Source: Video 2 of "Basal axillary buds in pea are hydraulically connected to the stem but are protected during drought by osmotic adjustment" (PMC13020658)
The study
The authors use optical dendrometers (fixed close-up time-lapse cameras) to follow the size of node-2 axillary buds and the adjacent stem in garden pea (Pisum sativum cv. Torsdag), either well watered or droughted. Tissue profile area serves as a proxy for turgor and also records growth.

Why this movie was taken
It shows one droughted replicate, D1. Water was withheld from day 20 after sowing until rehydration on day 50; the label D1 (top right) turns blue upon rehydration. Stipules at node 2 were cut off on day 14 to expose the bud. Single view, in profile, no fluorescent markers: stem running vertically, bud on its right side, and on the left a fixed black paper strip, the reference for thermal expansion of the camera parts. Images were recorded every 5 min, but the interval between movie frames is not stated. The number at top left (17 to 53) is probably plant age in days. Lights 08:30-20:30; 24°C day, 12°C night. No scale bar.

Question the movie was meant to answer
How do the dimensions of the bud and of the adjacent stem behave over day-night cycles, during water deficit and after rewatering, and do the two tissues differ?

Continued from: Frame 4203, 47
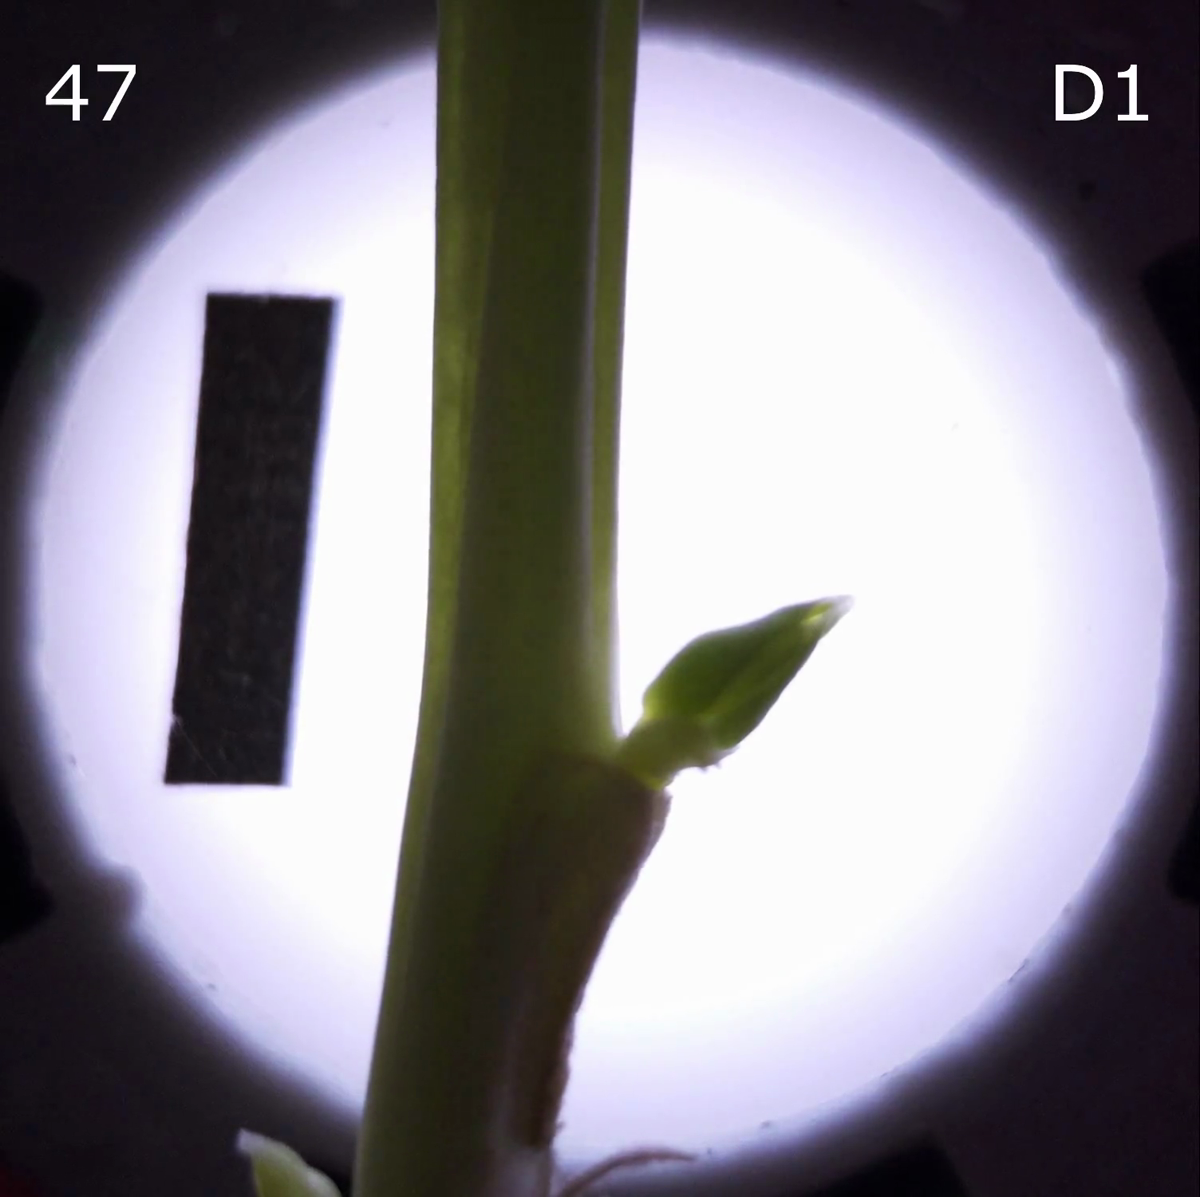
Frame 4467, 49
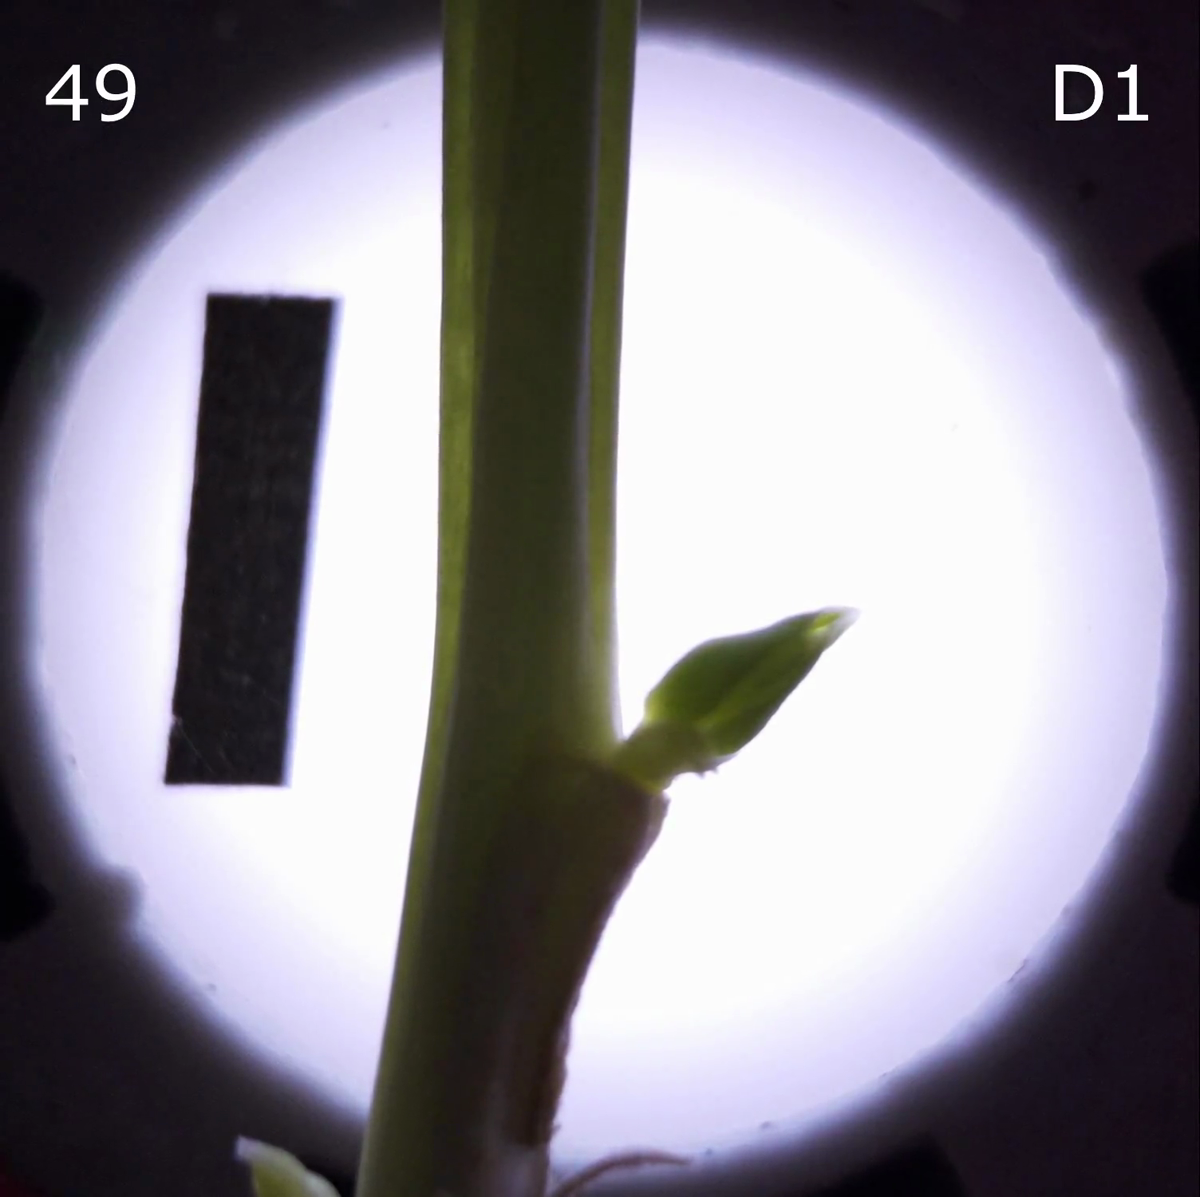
The stem's water deficit has deepened to a new minimum, and its recovery between daily low points is now weak. Above the node it is roughly 5% narrower than on day 47. It holds fairly steady into day 48, narrows, regains only a little, then shrinks again as the far flank draws in and the ribs sharpen. D1 has not yet been rewatered, so the soil can probably no longer refill the cortex even at night, and ever more of the loss carries over from one day to the next. Whether these cells can still recover fully is untested.

The bud stays within a few percent of its earlier length, although it may be slightly slimmer, so small volume losses cannot be excluded. Its tip sinks a further two to three degrees in small steps without lifting clearly, unlike on days 46 and 47. The sag thus accumulates along with stem shrinkage, which fits a re-angled attachment, but falling turgor in the short stalk is now about as plausible. Growth remains stalled.

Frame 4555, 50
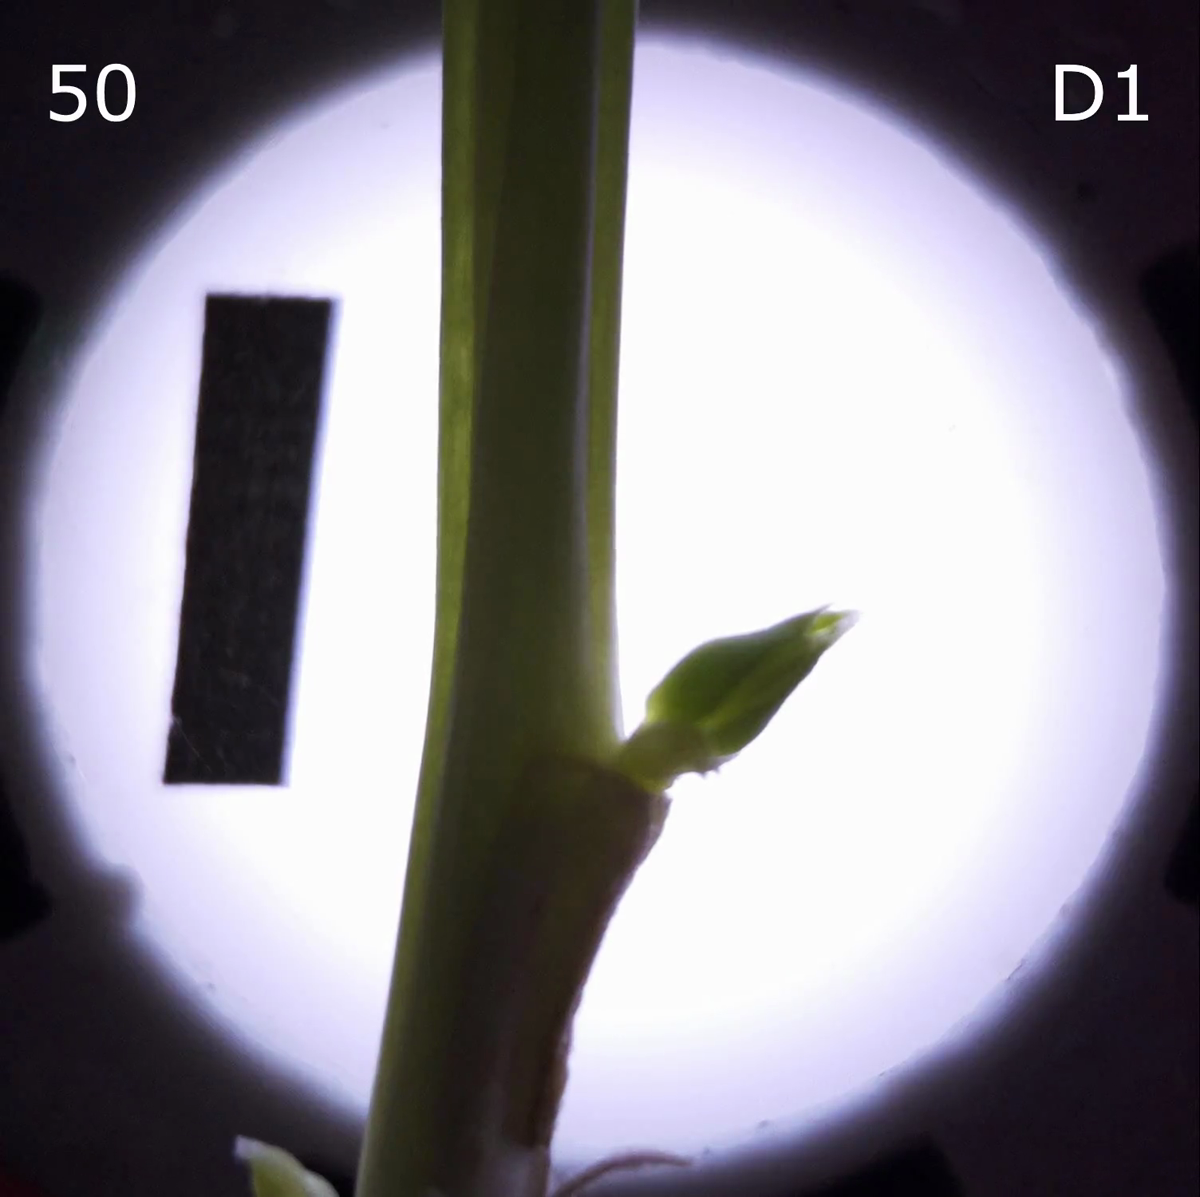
The stem stays near its day-49 minimum instead of refilling, so the daily rhythm of water loss and recovery has almost flattened. Its width above the node changes by only about 1-2%, slightly downward if anything, and the ribs stay sharp. The clock has only just turned to 50, probably around midnight, when the stem had clearly regained width at the turns to days 46 and 47. The dry soil can probably no longer refill the cortex, while closed stomata and falling leaf water loss may leave little further daily shrinkage. D1 has not yet been rewatered, so this is the depleted baseline against which recovery can be judged.

The bud keeps its length and outline, and its sagging pauses while the stem holds steady. That fits either a re-angled attachment or a stalk whose turgor has stopped falling. Persistent size points to buffered bud water but does not prove that its turgor is unchanged.

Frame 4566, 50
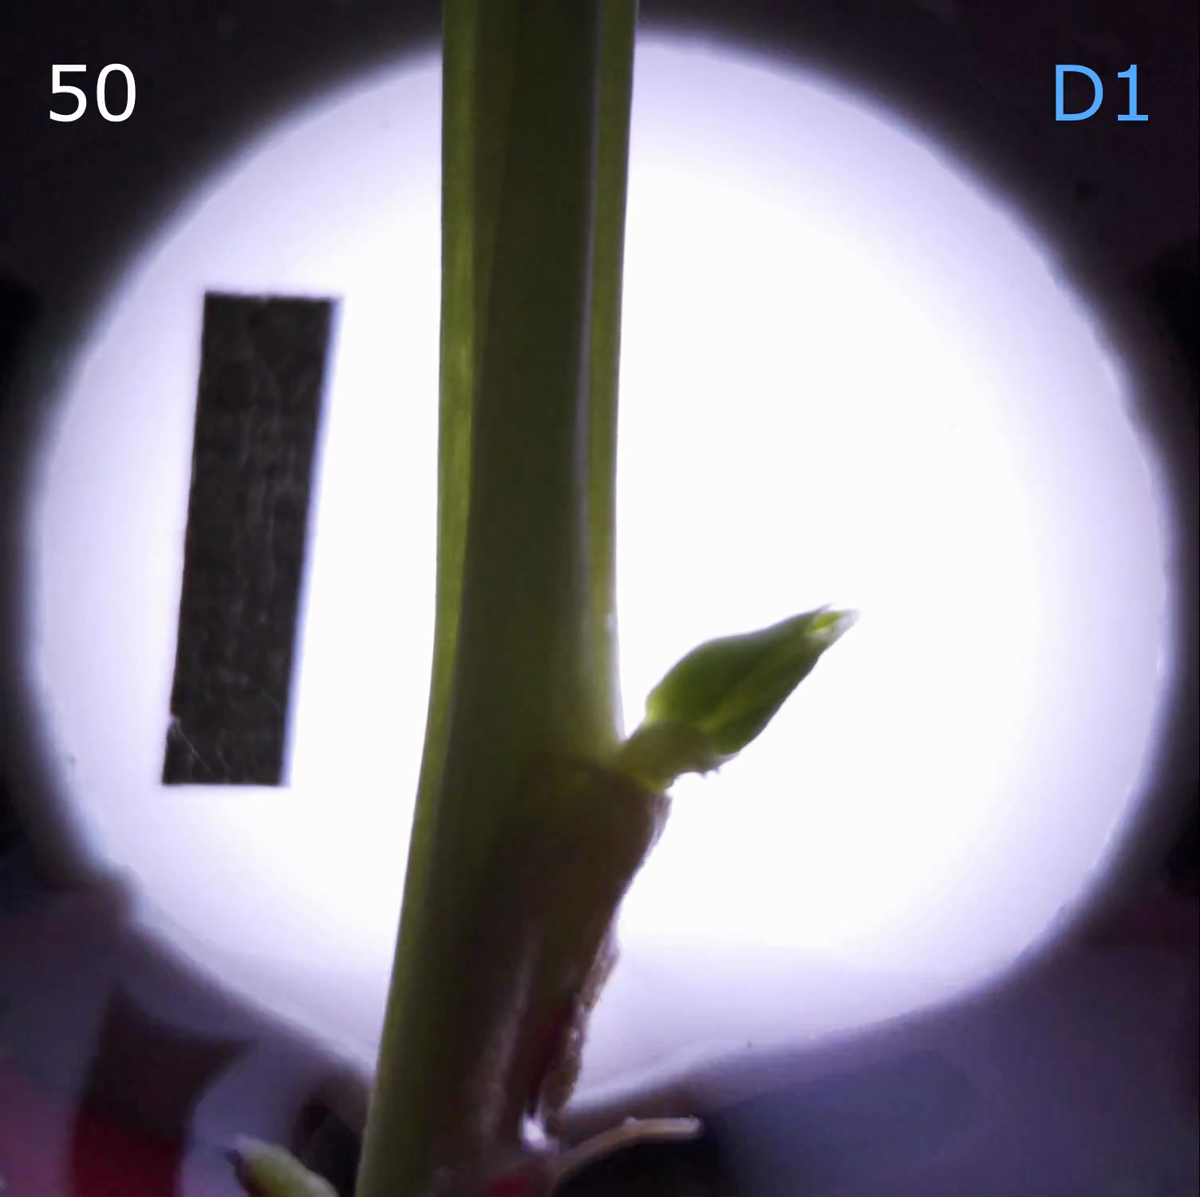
D1 has just been rewatered, as its label now shows, but neither living tissue has visibly responded yet. Above the node the stem keeps its day-49 to 50 minimum width with sharp ribs, so its cortical cells have not begun to refill measurably. Water must first wet the soil, enter the roots and relax xylem tension before it can move into the cortex, so this frame probably falls only minutes after watering. The bud likewise keeps its length, outline and sagging angle, which makes this a clean starting point for comparing the two recoveries.

Only the dead or dying tissue low on the stem changes: the lower edge of the brown remnant stands farther out and looks more ragged, and a dry strand at the stem's base sits higher. Disturbance during watering, or passive wetting of dead tissue, could explain this, and neither would indicate restored turgor. The lower shoot's tip also shifts slightly, which could have the same mechanical cause.

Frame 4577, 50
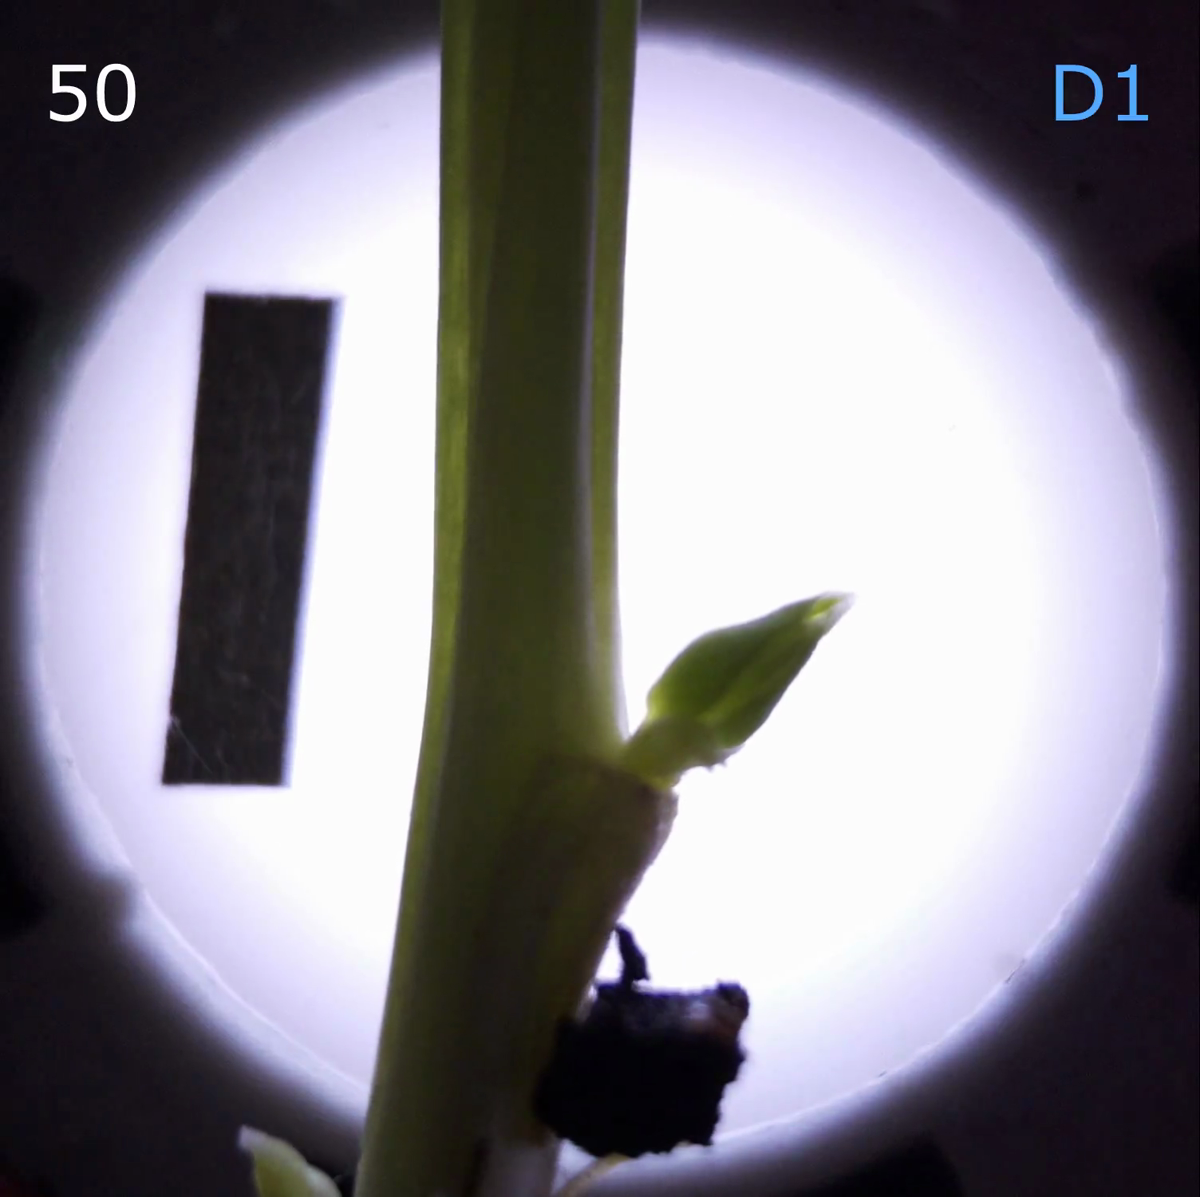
The stem has begun to take up water after rewatering, and the node-2 bud lifts with it. Above the node the stem widens by roughly 2-4%, with both flanks edging outward, so the path from roots through xylem to cortex still conducts. The ribs remain visible and the width is still well below its day-39 value, so refilling is partial. Water entering the roots probably relaxes xylem tension and lets cortical cells regain volume; lower transpiration could help if the darker surroundings mean lights are off.

The bud's tip rises by about three degrees while its length hardly changes, which suggests movement at its attachment or stalk rather than growth. Stem swelling could re-angle it, or its stalk could be regaining turgor. The lower shoot's tip also lifts slightly. The remnant's upper shoulder stands a little farther out, probably from rewetting. The dark clump against the lower stem is probably displaced substrate, supporting watering disturbance as the cause of the earlier shifts there.

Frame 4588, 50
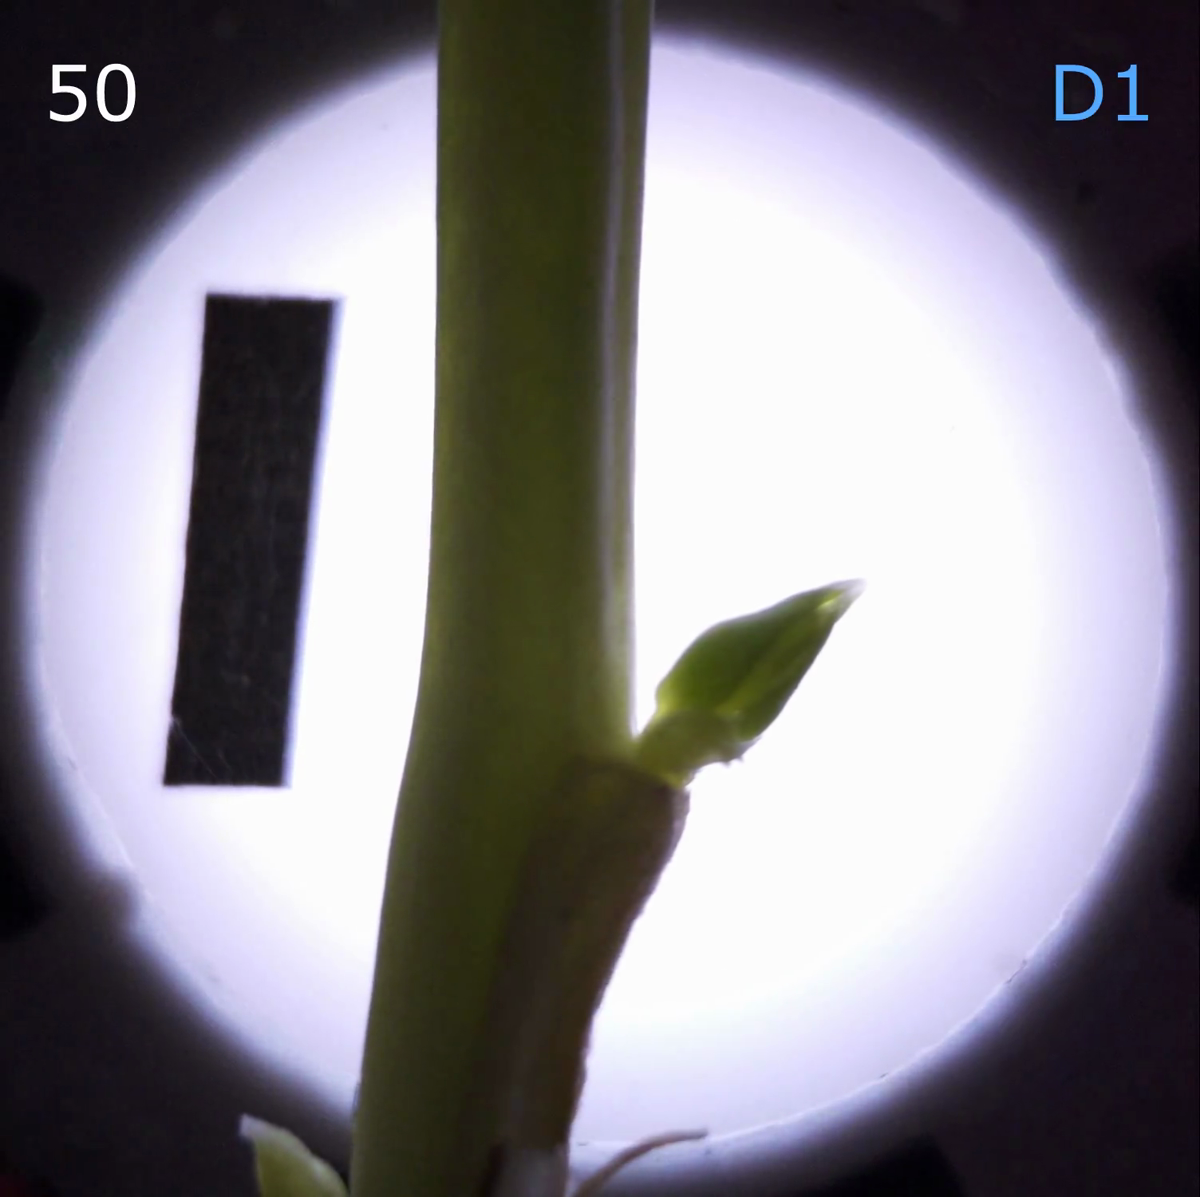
The stem is now refilling quickly. Above the node it widens by about 6% in roughly two hours, regaining most of the width lost since day 39, and by label time this is still before lights-on, so little transpiration competes for the water. Both flanks move outward and the rib on the far side flattens away, though the one facing the bud remains faintly visible. Such fast, near-even filling fits water moving from relaxed xylem into shrunken cortical cells, which restores turgor without needing new wall. It answers the question left open on day 49: enough cells kept intact membranes to recover most of their volume.

The bud swells as well. It lengthens by only about 1%, but its profile area grows by about 4% as its folded leaves fill out, which already replaces the small volume it lost late in the drought. It is carried outward with the flank and rises a further degree or so. The repeated match between stem swelling and bud lifting favours a re-angled attachment, although stalk turgor may contribute. Swelling and lifting start before the dark clump drops away, so its release did not cause them; its loss confirms it was not living tissue.

